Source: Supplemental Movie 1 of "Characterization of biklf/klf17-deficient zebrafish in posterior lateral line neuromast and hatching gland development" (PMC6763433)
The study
The authors use CRISPR/Cas9 to make zebrafish lines with a disrupted klf17 gene, which encodes a zinc-finger transcription factor, and examine the embryos through early development. Earlier morpholino knockdown work had suggested a role for klf17 in primitive red blood cell formation, so blood is one of the things they check.

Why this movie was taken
It is the wild-type reference for the blood observations, to be compared with two companion movies of klf17-mutant embryos of the same age. It shows one wild-type embryo at 36 hours post-fertilization in a single panel. The image appears to be plain transmitted light in greyscale tones; no fluorescent marker, stain or colour code is stated for this movie. The file has 66 frames of 800 by 600 pixels. No clock, scale bar or label is printed, and the frame interval, magnification, body region and orientation are not stated.

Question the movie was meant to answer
Are blood cells circulating in a wild-type embryo at this age, and if so, where and how do they move?

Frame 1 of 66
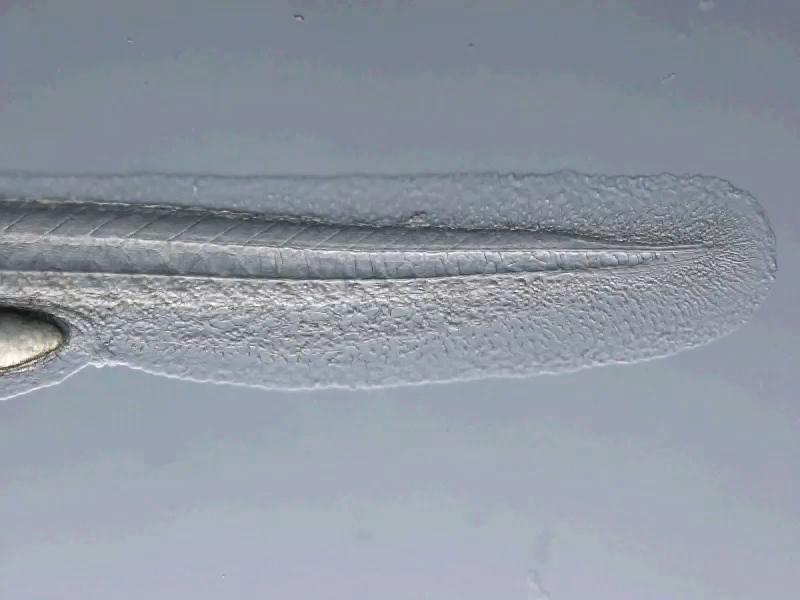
This is the tail of a 36-hour wild-type embryo, where blood leaving the heart turns around and starts back. The notochord stiffens the axis, its swollen vacuolated cells meeting at the cross-walls seen along the rod, while oblique boundaries above it separate the muscle segments. The end of the yolk extension marks the trunk side, and a thin fin fold surrounds the tail.

In zebrafish of this age, the caudal artery carries blood tailward just beneath the notochord, then blood loops into the caudal vein and its plexus and returns toward the heart. The circulating cells are mostly primitive erythrocytes, made earlier in the intermediate cell mass and driven by the heartbeat. Because klf17 knockdown had suggested a defect in making these cells, this embryo sets the normal standard: are red cells present, and do they complete the loop?

The tissue is well formed, and the densely textured band below the notochord lies where the artery and venous plexus should be. The rounded, clearer spaces in its lower part are probably plexus channels or the mesenchyme between them. Some of the grain may be blood cells, but one still cannot separate them from stationary stromal cells; only displacement between frames will show flow.

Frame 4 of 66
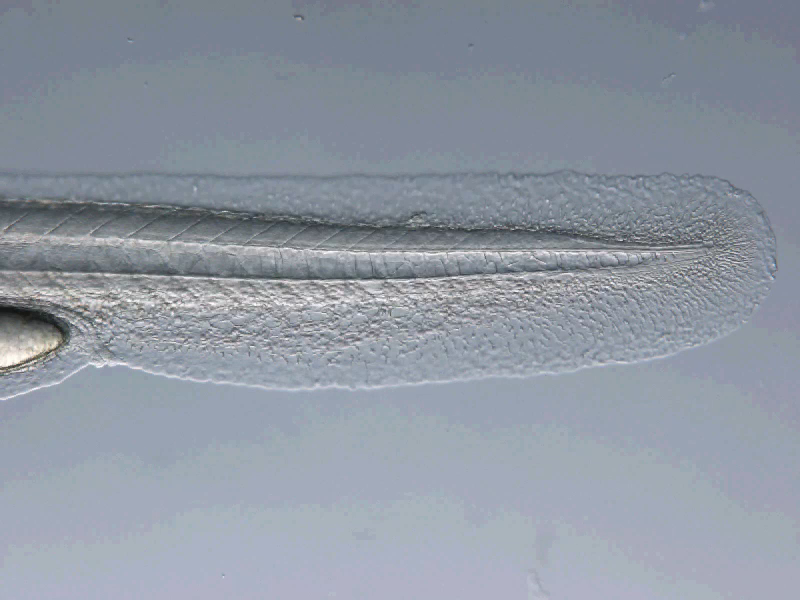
Red cells are already circulating through the tail in both directions, in this slow stretch between pressure surges. In the caudal artery, just under the notochord, the dark grains shift together toward the tail tip, by roughly a third of a muscle segment per frame. In the deeper venous channels they shift back toward the trunk at a similar pace. The notochord cross-walls, segment boundaries and yolk extension keep their positions, so neither a muscle twitch nor drift of the embryo carries the grain. Opposite motion in two neighbouring bands cannot come from the recording either. It is what red cells riding in an artery and a vein should do.

The clear, angular spaces between the channels keep their outlines throughout, which favours the second reading given earlier: they are stationary tissue between vessels rather than blood-filled channels. In other embryos, a honeycomb of such islands separates the channels of the caudal vein plexus, whose primitive form is laid down by about 32–36 hours (PMC10706262).

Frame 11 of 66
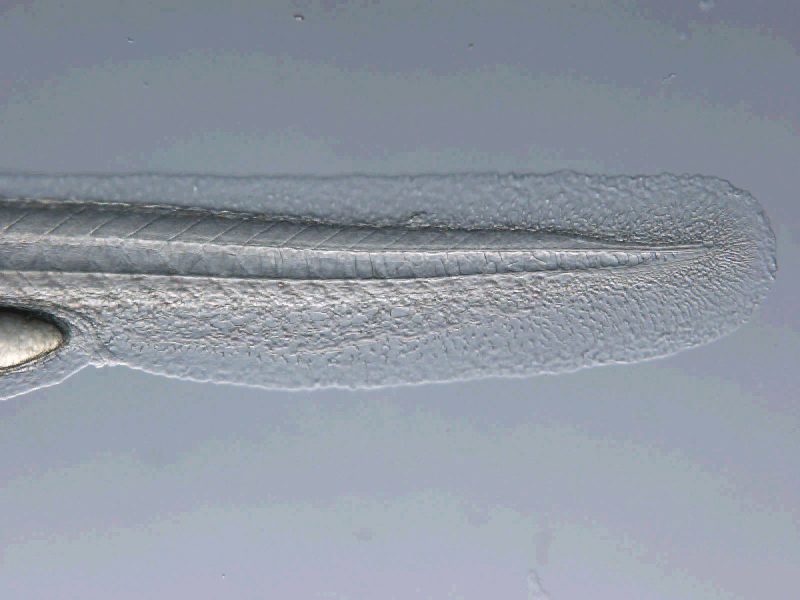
The heart drives the red cells in pulses. Just after frame 4 the stream in the caudal artery surges tailward, covering about three-quarters of a muscle segment per frame; it then slows to about a quarter by frame 9 and surges again as frame 11 arrives, six frames after the first surge. The returning cells in the venous channels also speed up and slow down, but less strongly, as expected where a plexus of branching channels spreads the pulse. Grain smears along the vessel during a surge and is crisp when flow is slow, because fast cells blur within the exposure.

The flecks in the ventral fin fold, the clear islands and the notochord cross-walls hold their places, so the cells are confined to vessels. The fin fold has no blood supply at this age, and its fixed flecks are probably epidermal or mesenchymal cells. Between the muscle segments nothing comparable moves, so red-cell traffic in the intersegmental vessels here is absent or too sparse to resolve.

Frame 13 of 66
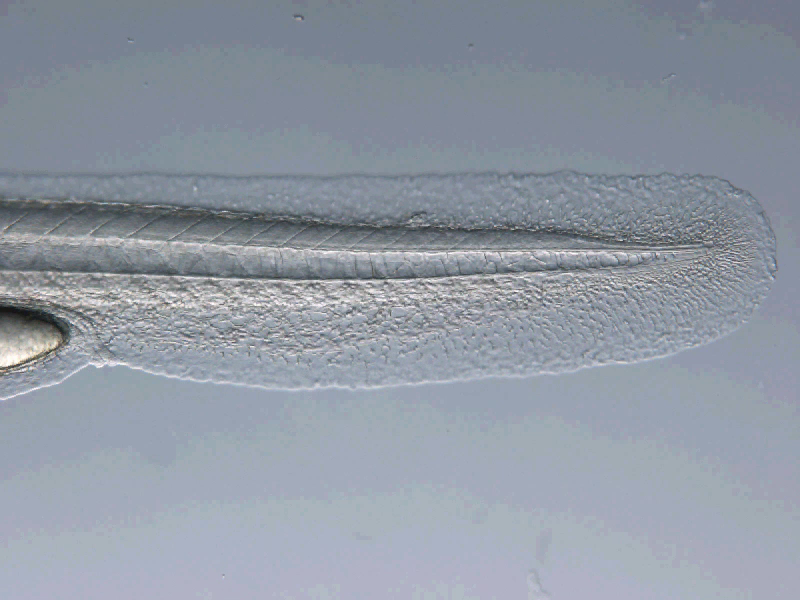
Blood is coming off a heartbeat surge. The arterial cells under the notochord slow from about three-quarters to about half a muscle segment per frame, and the cells returning through the venous channels are also still moving fast. In the outermost channel, which runs along the edge of the ventral fin fold and rises toward the notochord as the tail narrows, a nearly continuous oblique streak breaks into shorter flecks. The streak is probably the surge itself, with fast cells smeared along the vessel over its smooth border, and separate cells become visible again as they slow. The clear islands just above it and the notochord cross-walls stay put.

The channel's upward slope brings the vein toward the artery. Cells in it move toward the trunk, so blood must already have turned back farther along the tail.

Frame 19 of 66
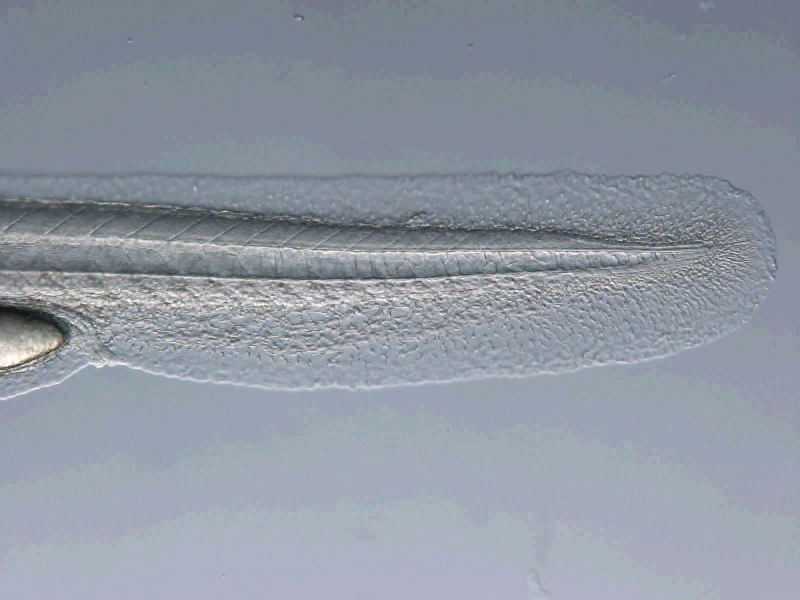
One full slow phase of the heartbeat passes and the next surge arrives. Red cells in the artery ease to about a quarter of a muscle segment per frame by frames 15–16, then run at more than twice that speed from frame 16 onward. The venous channels show the same slowing and quickening toward the trunk. Flecks in the outermost channel are separate while flow is slow, merge into a smoother streak around frames 17–18, and begin to separate again by the current frame.

A denser, darker group of cells can be followed in the artery from frame 17: it is carried tailward under the notochord by well over a muscle segment in two frames. The fin-fold cells, clear islands and notochord cross-walls stay in place. The surge follows the previous one after about six frames, which is the heart's rhythm as this recording samples it.

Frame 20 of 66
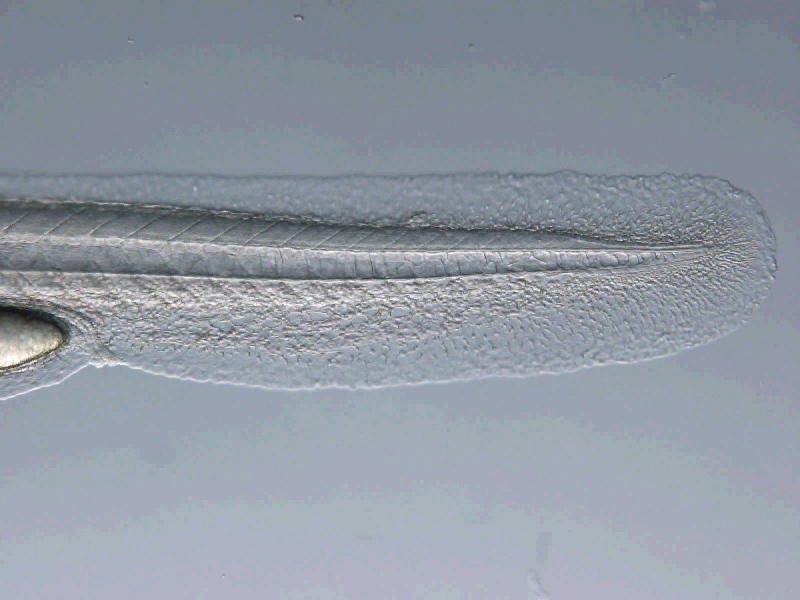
The arterial stream is slowing after the surge. The dense group of red cells under the notochord advances toward the tail tip by roughly a third of a muscle segment in this single step, less than in the step before, and its separate grains become easier to see. Cells in the venous channels keep moving toward the trunk around the clear islands. The islands themselves, the notochord cross-walls, the yolk extension tip and the row of small fixed cells at the base of the ventral fin fold all stay in place, so only the vessel contents are moving.

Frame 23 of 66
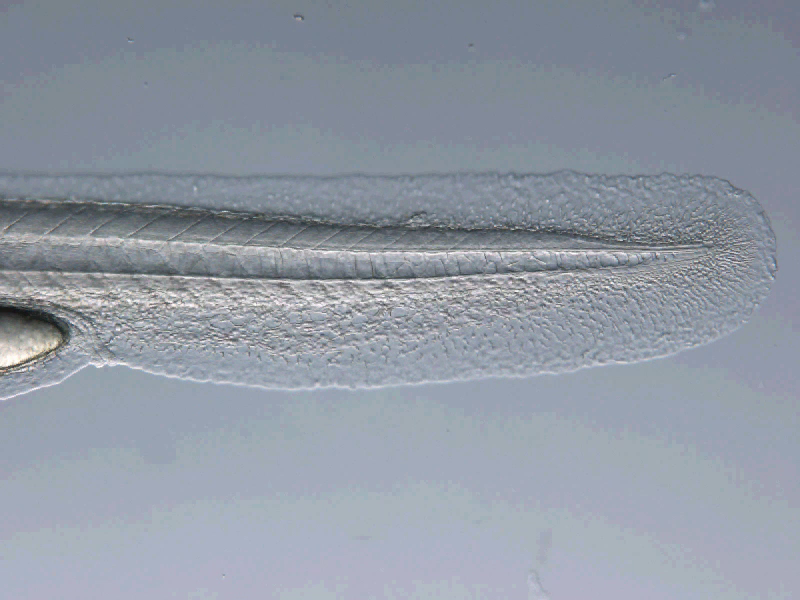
Flow passes through its slowest point between beats and starts to pick up again. In the artery, the dense group of red cells creeps tailward by about a quarter to a third of a muscle segment per frame, then speeds up on the way to frame 23, covering a little over one segment in all. Because it moves slowly, its individual dark grains stay distinct. In the lower venous channels, darker grains stream toward the trunk and begin to loosen into finer streaks as the next surge begins.

The islands, the notochord cross-walls and the fixed cells at the base of the fin fold keep their positions. Flow slows to a fraction of its peak between beats but does not stop or reverse.

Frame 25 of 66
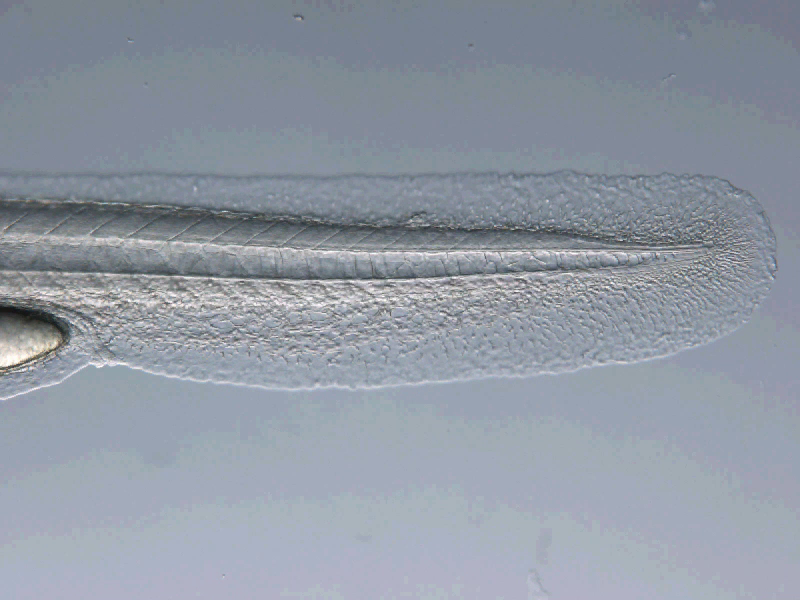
A heartbeat surge passes through the tail. The red cells in the artery jump tailward by about three-quarters of a muscle segment per frame, and the dense group followed earlier covers well over one and a half segments in two frames. Cells in the venous channels speed up toward the trunk as well. At frame 24 the grain in the artery and in the lower venous channels softens into streaks, because the cells move fast enough to blur; by frame 25 separate grains return as flow begins to ease.

The clear islands, notochord cross-walls and fixed cells at the base of the fin fold stay equally sharp throughout. That rules out the recording as the source of the softening and leaves the pulse. The surges so far recur about every six to seven frames.

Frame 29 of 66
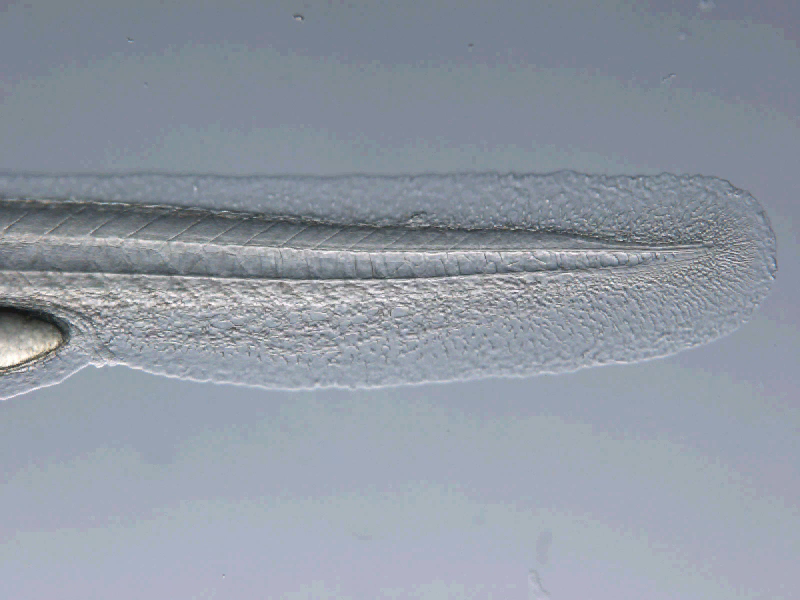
Blood is in the slow part of the heartbeat. Arterial cells drop from about half to about a quarter of a muscle segment per frame by frame 28 and are only just quickening at frame 29. The dense group of red cells reaches the far end of the artery, where the moving grain stops well short of the end of the notochord. Around this end, some grain already runs obliquely down and back toward the trunk, which is probably where cells turn into the venous plexus.

In the lower venous channels the short dark flecks look denser and crisper by the end; slower cells blur less, so this need not mean that more cells have arrived. They still move steadily toward the trunk around the clear islands. The islands, notochord cross-walls and fin-fold cells keep their outlines.

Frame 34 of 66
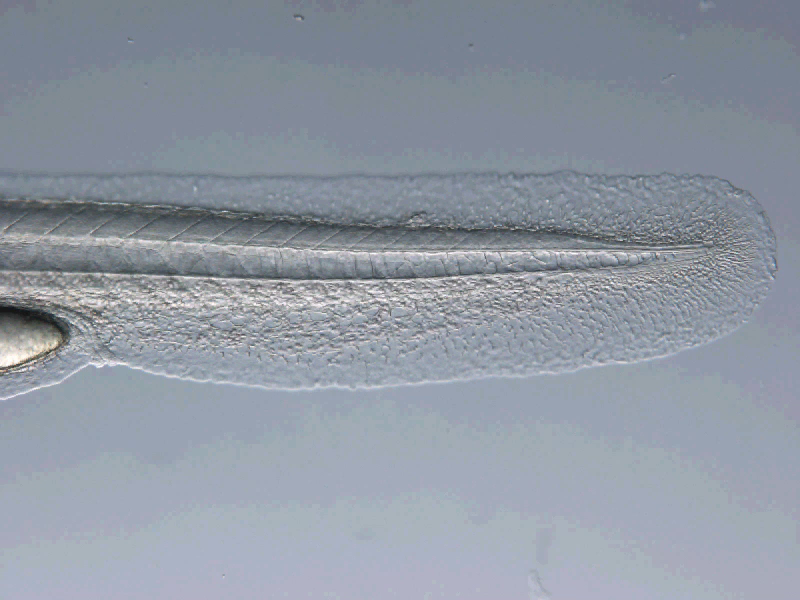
Another heartbeat surge runs through the circuit and dies away. From frame 29 to 31 the arterial red cells travel tailward by about three-quarters of a muscle segment or more per frame, then slow to about a third by the current frame. Cells in the venous channels follow the same course toward the trunk, with a smaller change in speed. In the outermost venous channel, bordering the ventral fin fold, the grain is smeared and faint around frames 30–31, when cells run fastest, and separate flecks come back along the oblique path by frame 34.

The clear islands just above, the notochord cross-walls and the fixed cells at the fin-fold base stay put. The surge comes about six frames after the previous one, so the heart is keeping a steady rhythm.

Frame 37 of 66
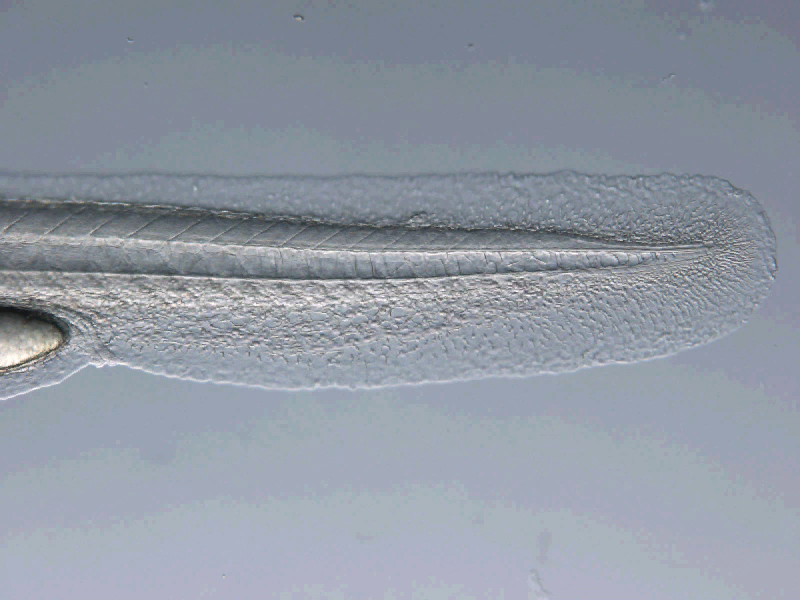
The next heartbeat surge arrives. Red cells in the artery crawl tailward at frames 34–35, then rush on into frame 36 and are still running at well over half a muscle segment per frame at frame 37. The venous channels speed up toward the trunk in the same step. The shift between frames 35 and 36 is unusually large in both vessels, so a frame is probably missing from the recording there and that step should not be read as a stronger beat.

Around frame 36 the flecks in the outermost venous channel merge into a smooth oblique line, and they separate again by frame 37. The clear islands, notochord cross-walls and spiky fixed cells at the fin-fold base hold their places. Cells keep moving throughout, so nothing has pooled in the plexus.

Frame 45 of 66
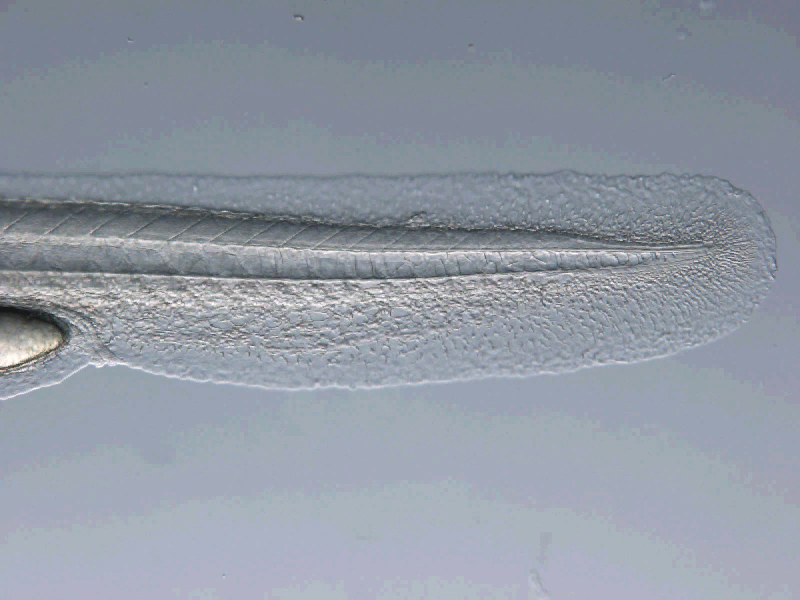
A whole heartbeat cycle passes. Arterial red cells slow to about a quarter of a muscle segment per frame by frame 40, surge to nearly a full segment per frame between frames 41 and 42, and slow again by the current frame. A dark knot of cells under the notochord can be followed from frame 40 to frame 44: it travels more than two segments toward the tail tip, most of it during the surge. The mottling is diffuse in mid-surge and small dark spots stand out again as the cells slow.

In the lower venous channels cells stream toward the trunk around clear islands that hold their outlines, also faster in mid-interval. The outermost channel smears into an oblique line at frame 42 and is broken into grains by the end. The notochord and fin-fold cells stay still.

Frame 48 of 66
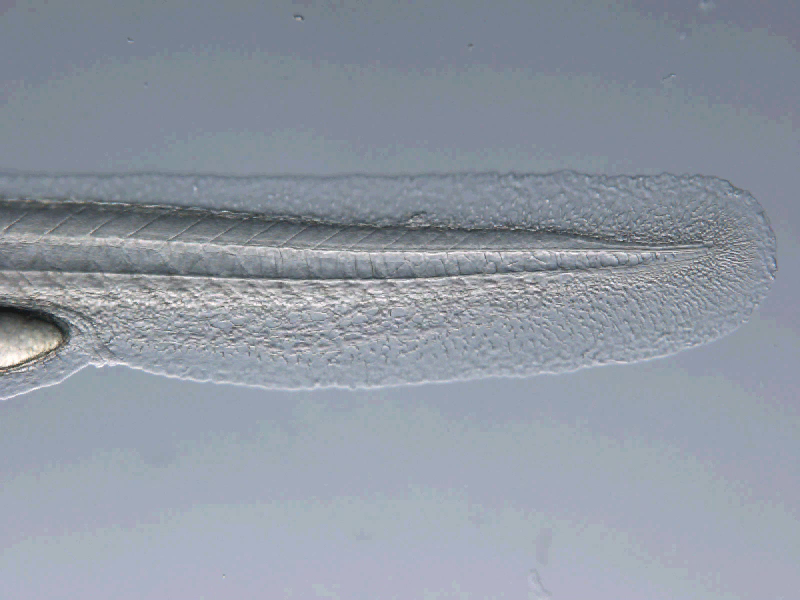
The heartbeat moves from its slow phase into a new surge. Arterial red cells advance tailward by about a quarter of a muscle segment at first, then by about three-quarters in the last step. The small dark spots under the notochord therefore give way to softer, elongated mottling: the same stream of cells, now moving fast enough to smear. In the lower venous channels the flecks partly merge as the returning cells quicken toward the trunk.

The notochord cross-walls, the clear islands and the spiky cells at the fin-fold base keep their places and their sharpness, so the softening belongs to the moving blood. This surge again follows the last by about six frames.

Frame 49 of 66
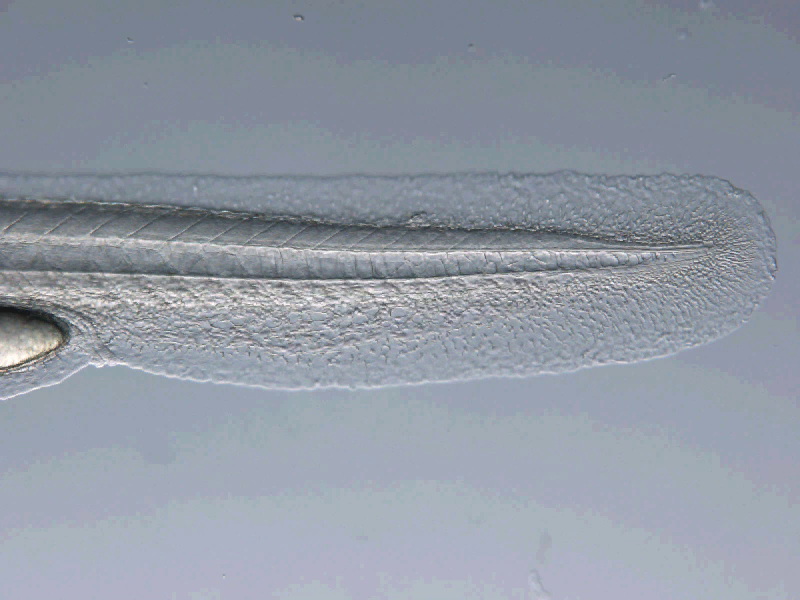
The surge is still under way. In this single step the red cells in the artery run tailward by about three-quarters of a muscle segment, and cells in the venous channels move toward the trunk at close to their fastest. The elongated mottling under the notochord is only beginning to break back into separate grains, as the peak passes. The clear islands, the notochord cross-walls, the tip of the yolk extension and the spiky cells at the fin-fold base all keep their places, so the tail has not twitched.

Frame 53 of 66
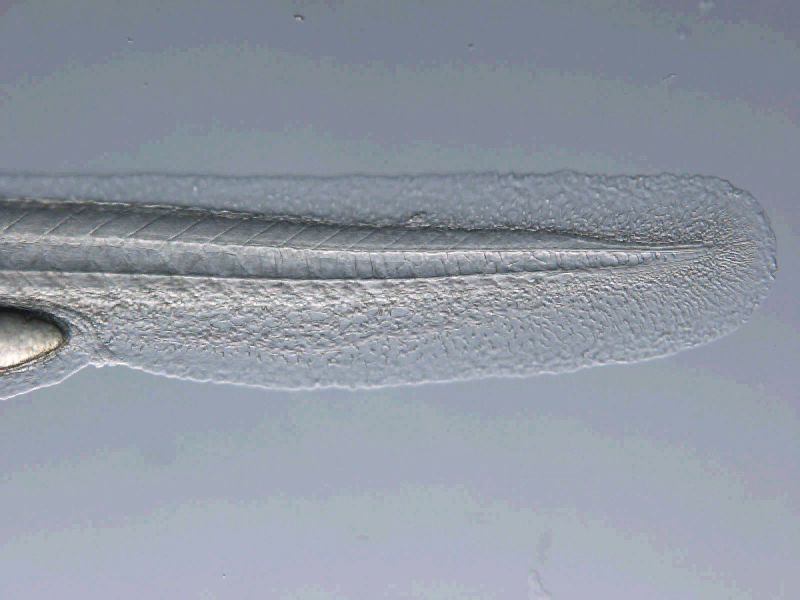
Flow slows to its low point and then surges again. Arterial red cells ease to about a quarter of a muscle segment per frame by frame 52, then speed up tailward into the current frame. In the lower venous channels, the fine oblique lines left by the last surge break into short flecks as the cells slow, then partly line up again as they quicken toward the trunk. The islands, the notochord cross-walls and the spiky cells at the fin-fold base keep their outlines.

The step from frame 50 to 51 is about double its neighbours in both vessels although the grain stays crisp, so a frame is probably missing there rather than a beat added. Allowing for that, the interval between surges is unchanged.

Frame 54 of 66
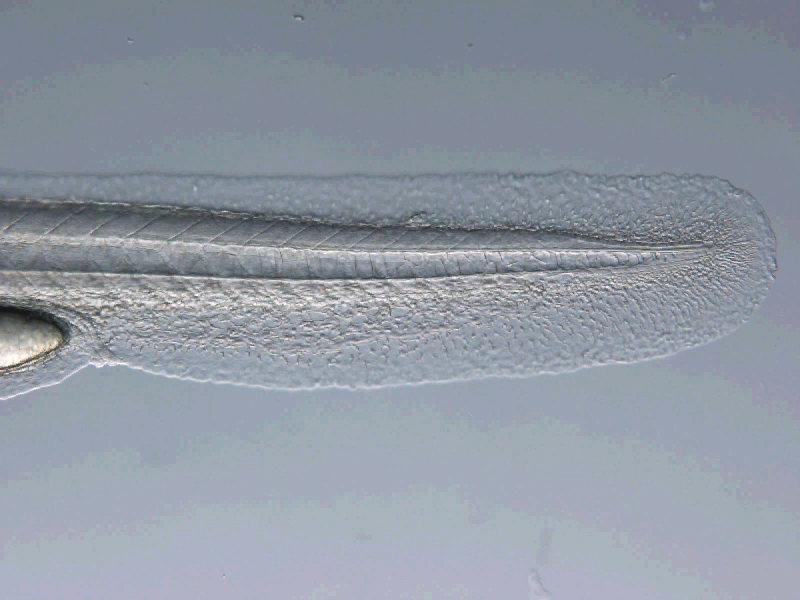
The heartbeat surge reaches its peak. Red cells in the artery travel tailward by close to a whole muscle segment in this one step, and the returning cells also run fast toward the trunk. The outermost venous channel, rising toward the notochord beside the ventral fin fold, shows a longer, smoother oblique streak than at frame 53, and the mottling under the notochord softens too. Fast cells smear along the vessel in this way, probably leaving the smooth vessel border to show more plainly. The notochord cross-walls, most clear islands and the spiky cells at the fin-fold base keep their places.

